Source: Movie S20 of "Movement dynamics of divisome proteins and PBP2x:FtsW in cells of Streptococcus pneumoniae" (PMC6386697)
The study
The authors use TIRF microscopy, including single-molecule TIRF, to follow cell division and peptidoglycan (cell wall) synthesis proteins in live, ovoid-shaped S. pneumoniae.

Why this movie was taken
It belongs to experiments on bPBP2x, a septal cell wall transpeptidase, in cells whose FtsZ is perturbed. The strain is most likely IU15041, unencapsulated, carrying HaloTag-bPBP2x and overexpressing FtsZ(D214A), a GTPase-defective form, from a zinc-inducible promoter; a control overexpressing normal FtsZ (IU15038) was also analysed, and the frames do not name the strain. Red is HaloTag-bPBP2x labelled with very little JF549 ligand (120 pM), so that only sparse, approximately single molecules are seen. Blue is bright field, outlining the cells, whose interiors look dark. No FtsZ marker is apparent. Single panel, one frame per second, clock from 0 to 180 s. Scale bar 1 µm.

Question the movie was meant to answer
How do individual bPBP2x molecules behave in cells overexpressing this FtsZ variant?

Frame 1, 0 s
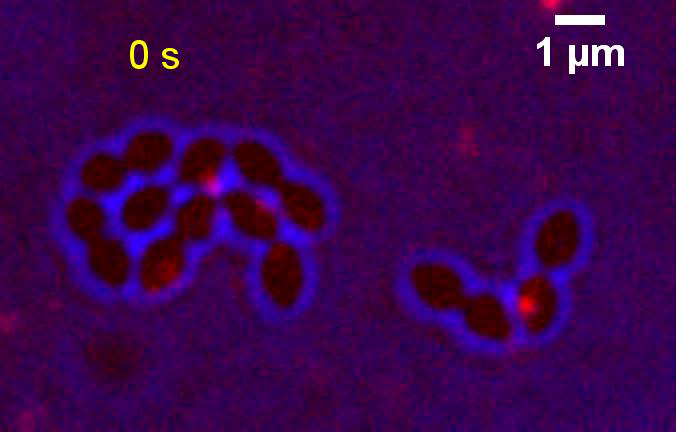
These pneumococci divide by building a septal wall at midcell, where treadmilling FtsZ filaments organise the division machinery. There FtsW polymerises lipid II into glycan strands and its partner bPBP2x, a membrane-anchored transpeptidase, crosslinks them. In normal pneumococci, bPBP2x and FtsW are known to travel together around the septum at roughly 20 nm/s. In some other bacteria, treadmilling FtsZ sets the pace of septal synthases; alternatively, wall synthesis itself drives them. Slowing treadmilling with GTPase-defective FtsZ separates these possibilities, if this is indeed the D214A strain: bPBP2x should slow too if FtsZ carries it, but keep its speed if synthesis powers it.

The cells sit as a cluster and a short chain, mostly ovoid, with no gross shape defect at this resolution. Only a few labelled bPBP2x molecules are detectable because most copies carry no dye. The clearest lies in the chain, about halfway along one cell's length and at its side, where a molecule on the septal ring would be expected. Fainter signals occur in the cluster, one where cells meet, so its owner is uncertain. Spots away from any cell are probably dye stuck to the glass, so location matters. Whether the midcell molecule is moving or held still cannot yet be told.

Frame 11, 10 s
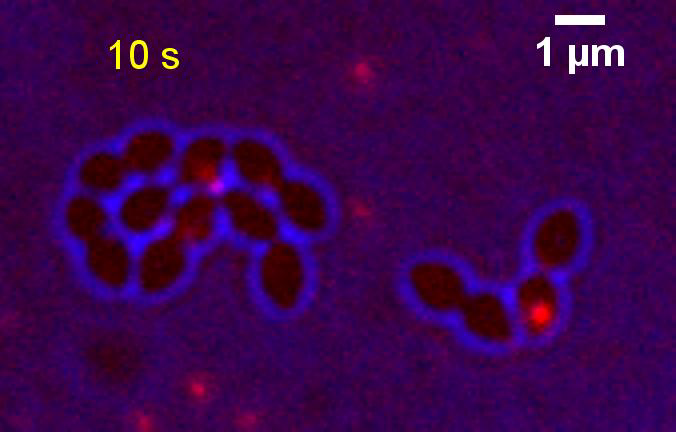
In the chain, bPBP2x is probably diffusing through the membrane rather than riding the septal ring. The signal at one cell's midcell flank at 0 s is later seen nearer one pole, back near the upper flank at 7 s, then at the pole by 8 s. If those last two sightings are one molecule, it covered about 0.7 µm in a second, over thirty times the normal septal speed, and without a steady direction. Two spots at 2 s show that this cell holds at least two labelled molecules, so some apparent jumps may be exchanges. Either way, the midcell position at 0 s was probably just a passing location.

By contrast, the signal where the cluster's cells meet barely moves in 10 s, whereas 20 nm/s would carry it about 200 nm. It could be immobilised bPBP2x or stuck dye. The cell beside it holds a dimmer, blurred molecule that has edged about 0.1 µm inward from its flank, a pace far nearer septal transport than free diffusion, though ten seconds is too short to establish a path. Only molecules engaged at septa can test whether treadmilling drives them.

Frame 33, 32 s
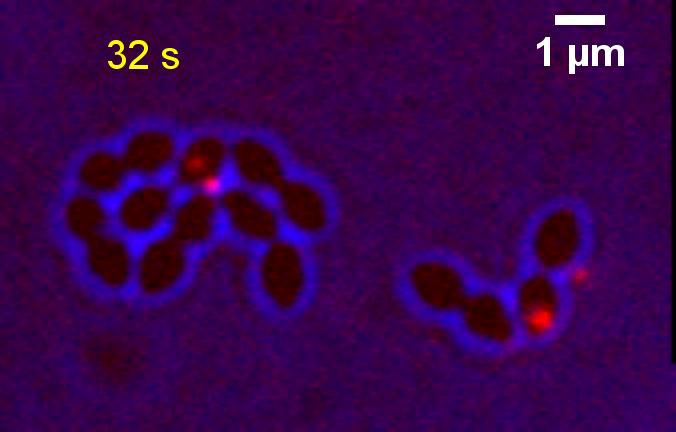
One bPBP2x molecule in the cluster now looks carried rather than diffusing. It lies in the cell beside the junction signal and creeps from near one flank toward the cell's middle, about 0.2 µm in 22 s or roughly 11 nm/s, in one direction and nearly across the cell's width. That orientation is what a molecule circling a division plane should show, though the path lies somewhat off mid-length. The neighbouring junction signal moves less than 0.1 µm, so drift does not explain it, and that signal is probably immobile protein or stuck dye.

The lower chain cell shows the contrasting fast state. Its bPBP2x moves from mid-width to one flank at 14 s, to near the pole at 17 s and to the opposite flank by 25 s. It is undetected at 28 s, faint at the upper pole by 31 s and bright in the lower half at 32 s. Blinking, escape from the thin illuminated layer or a second labelled copy could explain the gap. Another cluster cell also holds a bright molecule from 16 to 21 s that hops 0.2–0.5 µm at a time, as expected of diffusion.

Off-cell spots come and go, so many are probably transient dye.

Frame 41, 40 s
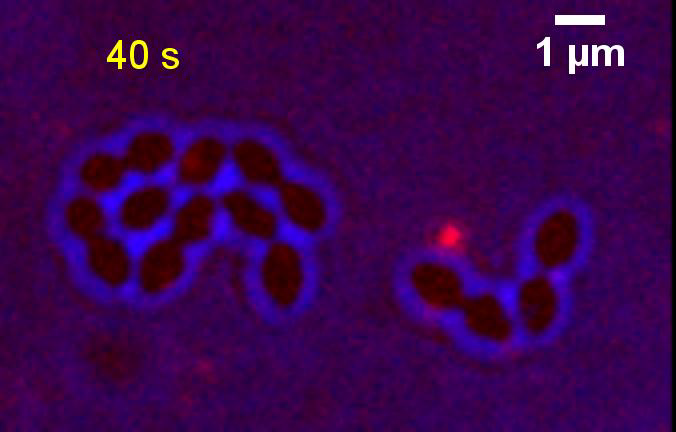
The cluster's slow bPBP2x keeps advancing in the same direction, as a molecule engaged in directional movement would. From 32 to 40 s it shifts about 0.1 µm, roughly 11 nm/s, matching its earlier pace; since the start it has covered about 0.4 µm, past the midline and toward the opposite flank. Any one short stretch looks nearly stationary, but the displacement adds up instead of cancelling, which argues against an immobile complex or random wandering. It dims by 40 s, perhaps because the membrane curves up from the glass toward the cell's far side. Its speed is about half the normal 20 nm/s, but one projected track is only a lower estimate and cannot show that FtsZ slowed it.

In the chain, the wandering bPBP2x is gone by 33 s and does not clearly return. The signal where the cluster's cells meet disappears in the same second. Such abrupt losses suit single dyes bleaching or blinking, though a diffusing molecule could also have left the illuminated layer. They do not show bPBP2x leaving a septum. The bright spot beside the chain at 40 s lies outside the cells and is probably transient dye.

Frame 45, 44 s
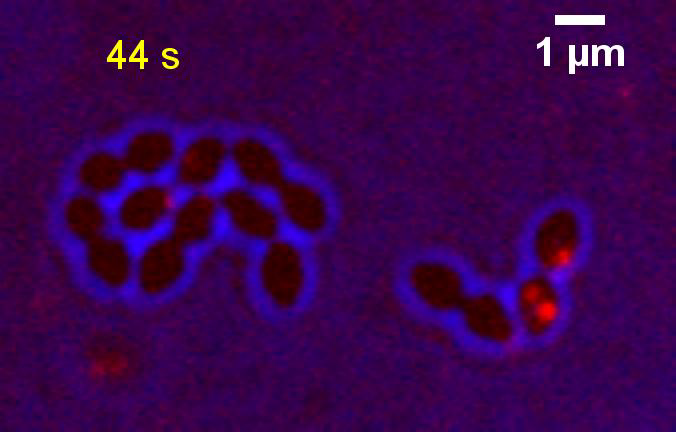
Labelled bPBP2x becomes detectable again in two touching cells of the chain, after no clear signal there at 42 s. One cell shows a molecule on its flank near mid-length at 43 s. By 44 s that cell has two, a brighter one about 0.1 µm further along the same flank and a dimmer one across the cell, roughly 0.45 µm away. The neighbour gains one near the pole facing it.

Sudden arrivals fit dyes recovering from blinking or molecules entering the illuminated layer. Fast-diffusing bPBP2x may also blur beyond detection and appear only when it slows, perhaps on binding a partner. If the flank signals are one molecule, its step is several times the normal 20 nm/s, but a single step cannot distinguish diffusion from exchange or localisation error. The offset pair does not establish a septal ring.

In the cluster, the slowly advancing molecule grows faint as it nears the far side of its cell. That fits the upper part of a path around the cell lifting it out of the illuminated layer, though gradual loss of focus on it is also possible. What drives it, FtsZ or wall synthesis, cannot be told without a speed comparison.

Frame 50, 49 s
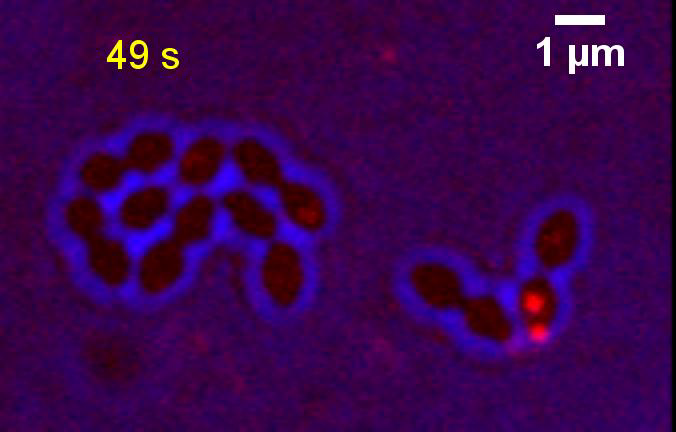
In one chain cell, bPBP2x again behaves mostly like a freely diffusing membrane protein rather than one held on a septal track. The three molecules seen at 44 s are all gone a second later. Three independent bleaching events in two cells would be an unlikely coincidence, so a brief focus change or motion blur may contribute.

A signal returns faintly in the lower of those cells at 46 s, is distinct near its upper pole at 47 s, and becomes two spots by 48 s. One then moves from the flank to the opposite pole, about 0.4 µm in a second and nearly twenty times the normal septal speed if it is one molecule. The other shifts about 0.2 µm per second and ends near mid-length, probably a passing position, though brief capture is possible.

The cluster's slow molecule is barely detectable by 47–49 s, close to the far side of its cell. Its whole path, about 0.45 µm in 47 s or 11 nm/s, ran nearly across the cell's width, so it is a good candidate for bPBP2x moving around a division plane. Elsewhere, a cell on the cluster's outer edge shows a diffuse signal that becomes a spot at 49 s, consistent with a fast molecule slowing.

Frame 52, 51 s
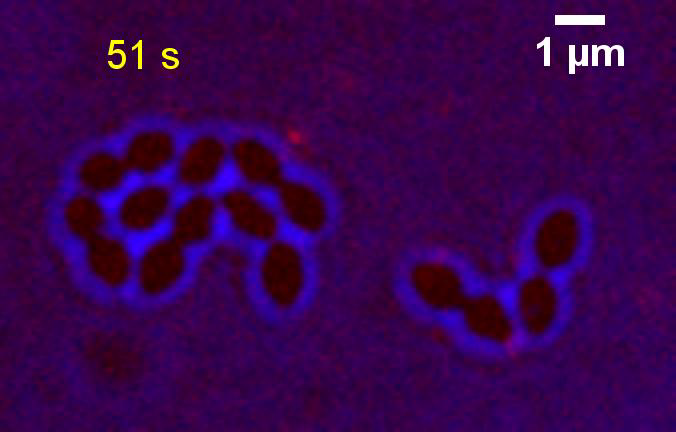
The lower chain cell shows no bPBP2x held at its septum for more than a moment. Both bright molecules there, one near mid-length and one at the pole, vanish together between 49 and 50 s, leaving at most a weak haze along one flank, and by 51 s almost nothing. The cell on the cluster's outer edge loses its signal in the same second, so any slowing there was brief. This repeats the joint loss at 45 s, but dye outside the cells is still sharp at 51 s, so a focus change is less likely. Fast diffusion smearing molecules below detection is a reasonable guess, though coincident bleaching or blinking remains possible.

The mid-length molecule therefore gives no support for lasting capture: 20 nm/s would have moved it only about 20 nm before the next frame. The cluster's slow molecule, which did hold a directional path for most of a minute, is also lost at about 50 s, after fading gradually rather than vanishing at full strength. A faint signal persists where two chain cells meet, perhaps stuck dye or immobile bPBP2x.

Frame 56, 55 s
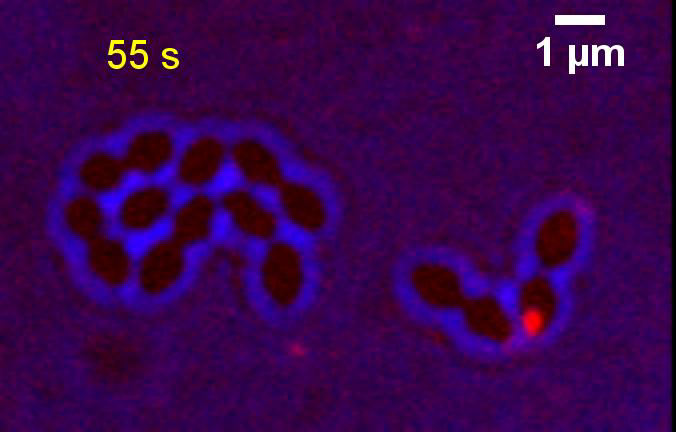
The lower chain cell regains a labelled bPBP2x, which wanders along the membrane instead of following a steady septal path. Its haze at 52 s resolves into a spot on the flank near the lower pole at 53 s. By 54 s the spot lies about 0.3 µm closer to mid-length, and by 55 s it has moved about 0.2 µm back toward that pole. If this is one molecule, each step is over ten times the normal 20 nm/s. The reversal, mostly along the cell's length, suits diffusion rather than travel around a septum.

The spot is sharper and its steps are shorter than in earlier jumps, so it may be slowed by brief binding, though three sightings cannot show this. Haze sharpening into a spot favours the idea that fast motion hides labelled molecules, but dye recovery or a second copy remains possible.

The cluster shows only a fleeting flank signal at 54 s, and the faint signal between the chain cells persists. FtsZ's role is still untested.

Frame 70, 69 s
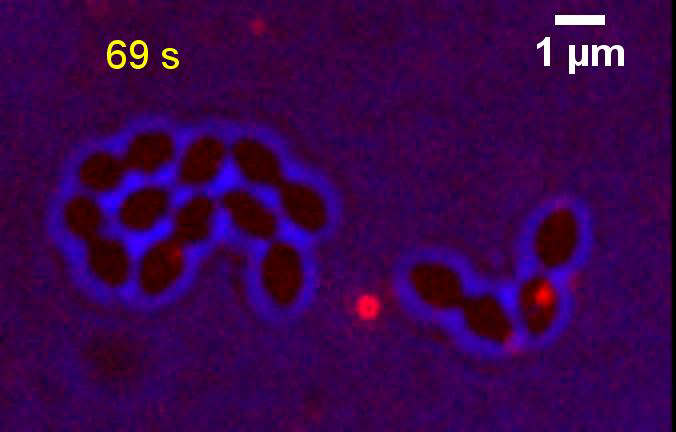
Labelled bPBP2x in the lower chain cell lingers near one pole, then reappears in the other half, again without following a septal path. The molecule crosses the polar region between 55 and 57 s, about 0.3 µm or roughly seven times the distance 20 nm/s would give, and a dim signal is back at the pole by 60 s. Only weak haze or nothing shows until a faint spot near the upper pole at 67 s; by 69 s it is bright, about 0.2 µm nearer mid-length. Because detection lapsed, this may be the same molecule or another copy.

In the cluster, one cell shows a bPBP2x spot at 57 s that is gone by 60 s, while a neighbour's haze at 62–64 s precedes a small flank spot at 69 s, consistent with slowing but not proof of binding.

The signal between the chain cells stays put where normal septal motion would have carried it about 280 nm, favouring stuck dye or immobile bPBP2x. No septal speed emerges, so FtsZ's role remains untested.

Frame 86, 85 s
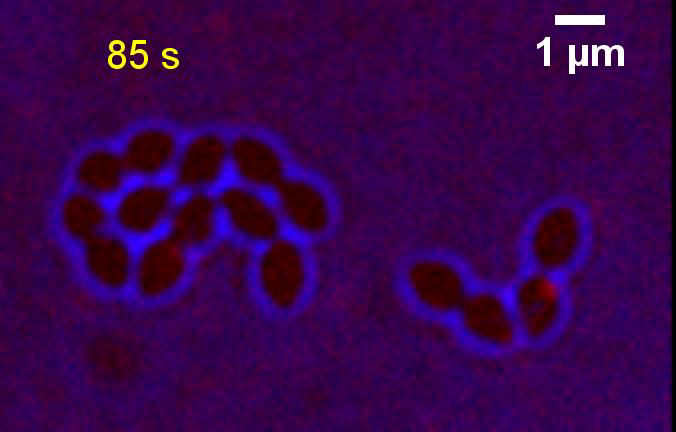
The lower chain cell holds at least two labelled bPBP2x molecules that keep returning near mid-length without following a steady septal path. From 69 to 72 s the net shift is only about 0.15 µm, but the signal swings to the opposite side and back, with two weak spots at 71 s. Nothing is detected from 73 to 75 s. A signal then shows in every frame from 76 to 85 s, moving 0.15–0.35 µm each second and changing direction. Two spots stand apart at 83 s, a bright one on one flank and a dimmer one toward the upper pole. Exchanges between copies could therefore explain some jumps, and hindered diffusion with brief binding near the division site is only a guess. These moves are around ten times the septal pace.

In the cluster, the end cell's spot at 72 s is gone by 74 s. Another cluster cell keeps a weak flank signal from 69 to 86 s that moves less than about 0.05 µm, where 20 nm/s would have given over 0.3 µm, so it is immobile bPBP2x or dye. The faint signal between the chain cells also remains.

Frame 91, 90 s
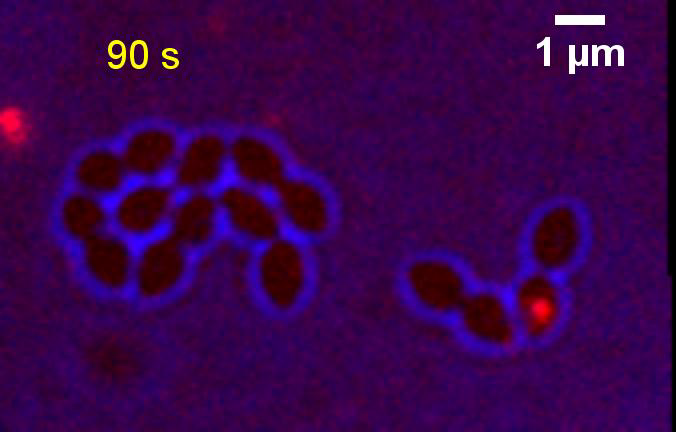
In the lower chain cell, labelled bPBP2x stays near mid-length for several seconds but still moves too irregularly for a steady septal path. From the upper flank at 85 s it shifts about 0.25 µm toward mid-length by 86 s and is only a faint flank signal at 87–88 s. It is bright again nearer the cell's middle at 89 s, about 0.2 µm away, then moves another 0.15 µm toward the lower pole by 90 s. If this is one molecule, it is well above 20 nm/s throughout. The dimming at the flank may reflect membrane curving away from the glass, though blinking is also possible. Weak capture near the division site remains a guess.

Cluster cells show only passing haze, as expected for fast diffusion. A faint signal still lies between the chain cells, so it is either stuck dye or immobile protein. FtsZ's role remains untested.

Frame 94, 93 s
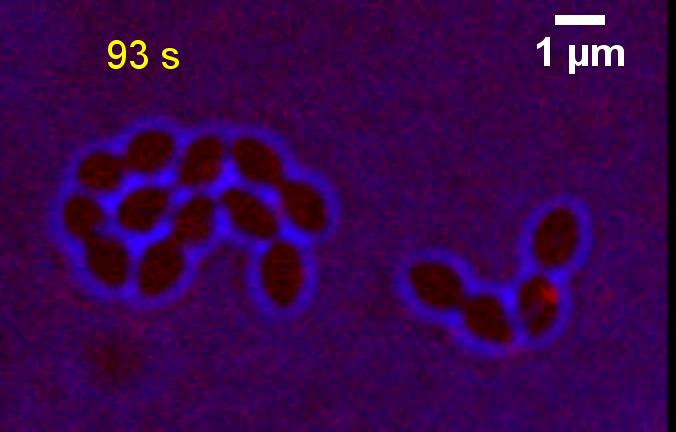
The lower chain cell carries at least two labelled bPBP2x molecules, and neither holds a septal path. The bright one pauses near mid-length, shifting less than 0.1 µm from 90 to 91 s, when a dimmer one shows about 0.4 µm away on the opposite upper flank. By 92 s there is a single bright, oblique streak between those positions, probably both molecules overlapping or one moving during the exposure. It runs more along the cell than across it, so it does not resemble a septal band. By 93 s only a weaker spot remains on the upper flank, about 0.3 µm away, well beyond a 20 nm/s step. The other molecule may have bleached, blinked or blurred by diffusing fast.

The second copy makes my single-molecule speeds for 85–90 s less secure, since some steps could be exchanges. The one-second pause is compatible with brief capture but too short to show it. Cluster cells show no distinct bPBP2x, and FtsZ's role remains untested.

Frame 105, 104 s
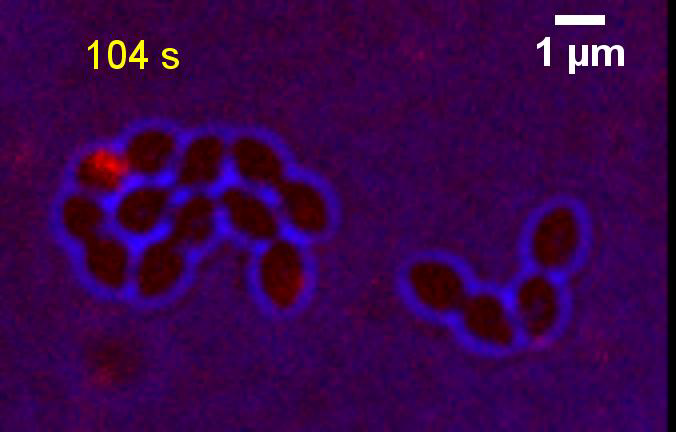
Labelled bPBP2x in the lower chain cell moves down to the pole and roams that half of the cell, still behaving as a membrane-diffusing enzyme rather than one advancing around a septum. From the upper flank at 93 s it is about 0.3 µm lower on the same flank at 95 s, crosses to the other side at 96 s, about 0.45 µm in a second, and is bright near the lower pole at 97 s. It then shifts back toward mid-length by 98 s, lies at the pole's other side by 100 s, and is dim by 102 s. At 103 s a bright signal shows near the lower pole with another in the touching neighbour, and both are gone at 104 s, so two labelled copies are involved.

In the cluster, one cell's flank spot at 98 s is gone at the next frame. Another cell lights up at 104 s with a broad, uneven signal, probably a molecule moving during the exposure or several copies. More telling, a weak signal has appeared on one flank of the cluster's end cell, just poleward of mid-length, by about 100 s and stays there through 104 s, unlike the passing haze elsewhere. It may be a molecule that has been captured.

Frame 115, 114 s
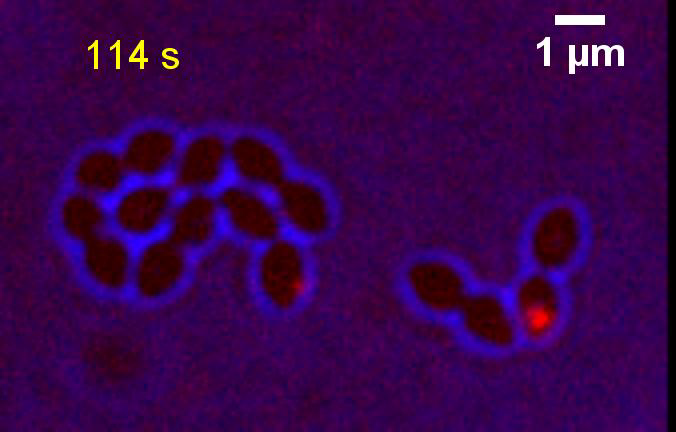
The best candidate for captured bPBP2x is now in the cluster's end cell. A weak signal on one flank, just poleward of mid-length, sharpens to a small spot by 112–114 s and edges about 0.1 µm toward the nearer pole in 10 s, or 9 nm/s. That is far slower than the diffusing copies and resembles the pace of the cluster molecule that crossed its cell earlier. Ten seconds is too short to separate a directed path from immobile protein or dye with localisation error. Motion around a curved membrane would also run partly along the viewing axis, hiding some displacement.

The lower chain cell shows a dim flank spot at 108 s and then a bright molecule near its lower pole at 111–112 s. It is undetected at 113 s and bright again at 114 s, about 0.25 µm nearer mid-length. That gap means it could be another copy, and the change lies along the cell's length rather than around a septum.

The cluster cell that lit up at 104 s is dark by 106 s, so its signal was brief. One slow flank candidate cannot yet reveal FtsZ's role.

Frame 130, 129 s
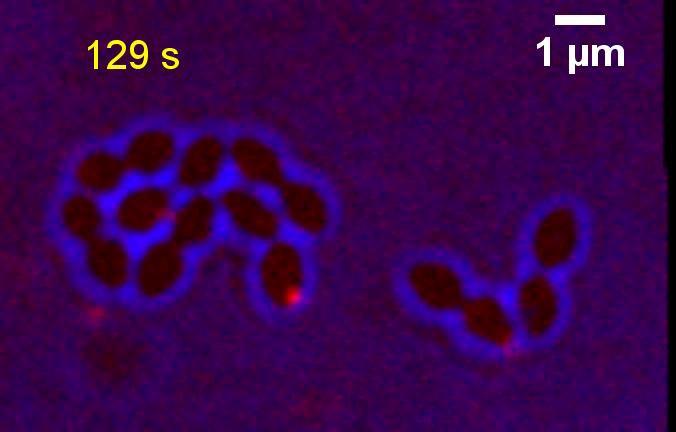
In the cluster's end cell, bPBP2x now travels in one direction along the membrane, the behaviour expected of a molecule moved processively rather than diffusing. The spot advances from the flank toward the pole by about 0.2 µm in 15 s, near 13 nm/s, brightening as it goes while the cell stays put. Its displacement builds up second after second, so immobile protein or stuck dye is unlikely, and random wandering on a tether is a poor fit. The pace matches the earlier cross-width track in the cluster and lies at the lower side of the normal spread, about 20 ± 6 nm/s in other work (PMC12214887). The path is unusual: it follows the cell's edge toward a pole instead of crossing at midcell. The study reports that overexpressed FtsZ(D214A) misplaces planes of wall synthesis, so an off-centre, tilted track would fit that strain, but the strain and the synthesis are not visible here.

In the lower chain cell, bPBP2x keeps roaming: faint on one flank at 116 s, bright on the other at 117–119 s, then about 0.5 µm away at the pole by 122 s. It is lost at 124 s, and a dim polar signal returns at 127–128 s.

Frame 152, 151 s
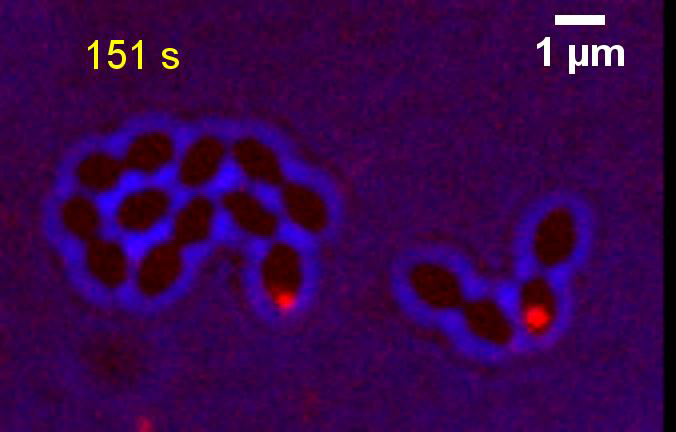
The cluster's end cell still carries its directional bPBP2x, which rounds the edge of the cell toward the pole. Between 129 and 151 s it advances about 0.2 µm, averaging 10 nm/s: it keeps about 12 nm/s until 142 s, scarcely moves from 142 to 150 s, then goes on the same way. A pause followed by renewed travel in the same direction suits an enzyme complex that stalls and resumes, though localisation error limits how well a stall can be judged. The turn follows the curve of the cell outline, so it need not mean a new mode of motion. The molecule is brightest around 151 s, perhaps because the membrane there lies closest to the glass. Its path is still not a simple ring at midcell.

The lower chain cell shows the contrasting fast state. A bright molecule stays along one flank from 134 to 138 s in steps of 0.1–0.25 µm, and none is clear at 140 s. Another sighting near the lower pole at 145–147 s moves 0.2–0.3 µm each second, vanishes for two seconds, and a bright signal is back in that half at 150–151 s. These may be different copies.

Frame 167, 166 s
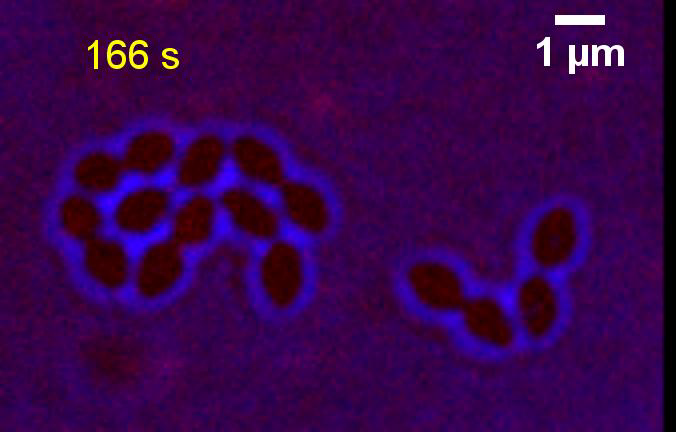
In the cluster's end cell, bPBP2x completes its directional run at the pole and is then lost. From 151 to 163 s it moves about 0.17 µm further, near 15 nm/s, curving around the polar edge while it dims. Over the minute since about 104 s it has covered some 0.65 µm at 11–12 nm/s without turning back, while the cell did not move. It disappears within one second, between 163 and 164 s, while still distinct. Single-step loss suits one dye bleaching, while the dimming before it may mean the membrane was carrying it up out of the illuminated layer. Such persistence marks a bound, transported molecule rather than one trapped at a pole, but one track at somewhat over half the mean normal speed is not evidence that altered FtsZ slowed it.

The lower chain cell repeats the mobile behaviour. At least two signals show at 152 s, only haze or faint spots follow, and a bright molecule at 158–160 s jumps 0.35–0.45 µm each second before it is gone at 161 s. Passing haze in cluster cells also suggests fast diffusion.

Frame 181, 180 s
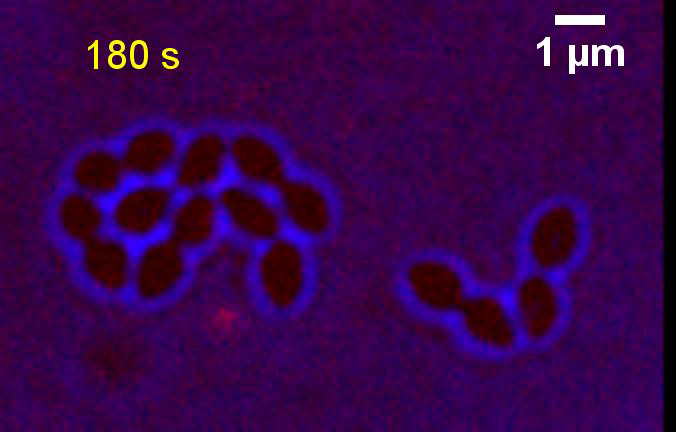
The lower chain cell's bPBP2x ends the movie as it behaved throughout, as a mobile membrane protein with brief detectable pauses. A molecule appears on the flank near mid-length at 171 s, lies near the lower pole at 172 s, over 0.5 µm away, and by 173 s a signal is about 0.4 µm further, where the cell meets its neighbour. If this is one molecule, each step is over twenty times 20 nm/s. The last signal could instead belong to the neighbour. It is gone by 174 s.

Dye beside the cluster stays roughly in place from about 171 to 180 s, so a held molecule should remain detectable. Cluster cells show only passing haze, including across two touching cells at 178 s. The end cell's slow molecule never returns, which favours bleaching.

The wider study found that bPBP2x motion depends on wall synthesis rather than treadmilling (PMC8563077, PMC10994846). The two slow directional molecules in the cluster fit that view if FtsZ is defective here, but without an FtsZ signal or a control in the same movie they cannot prove it.

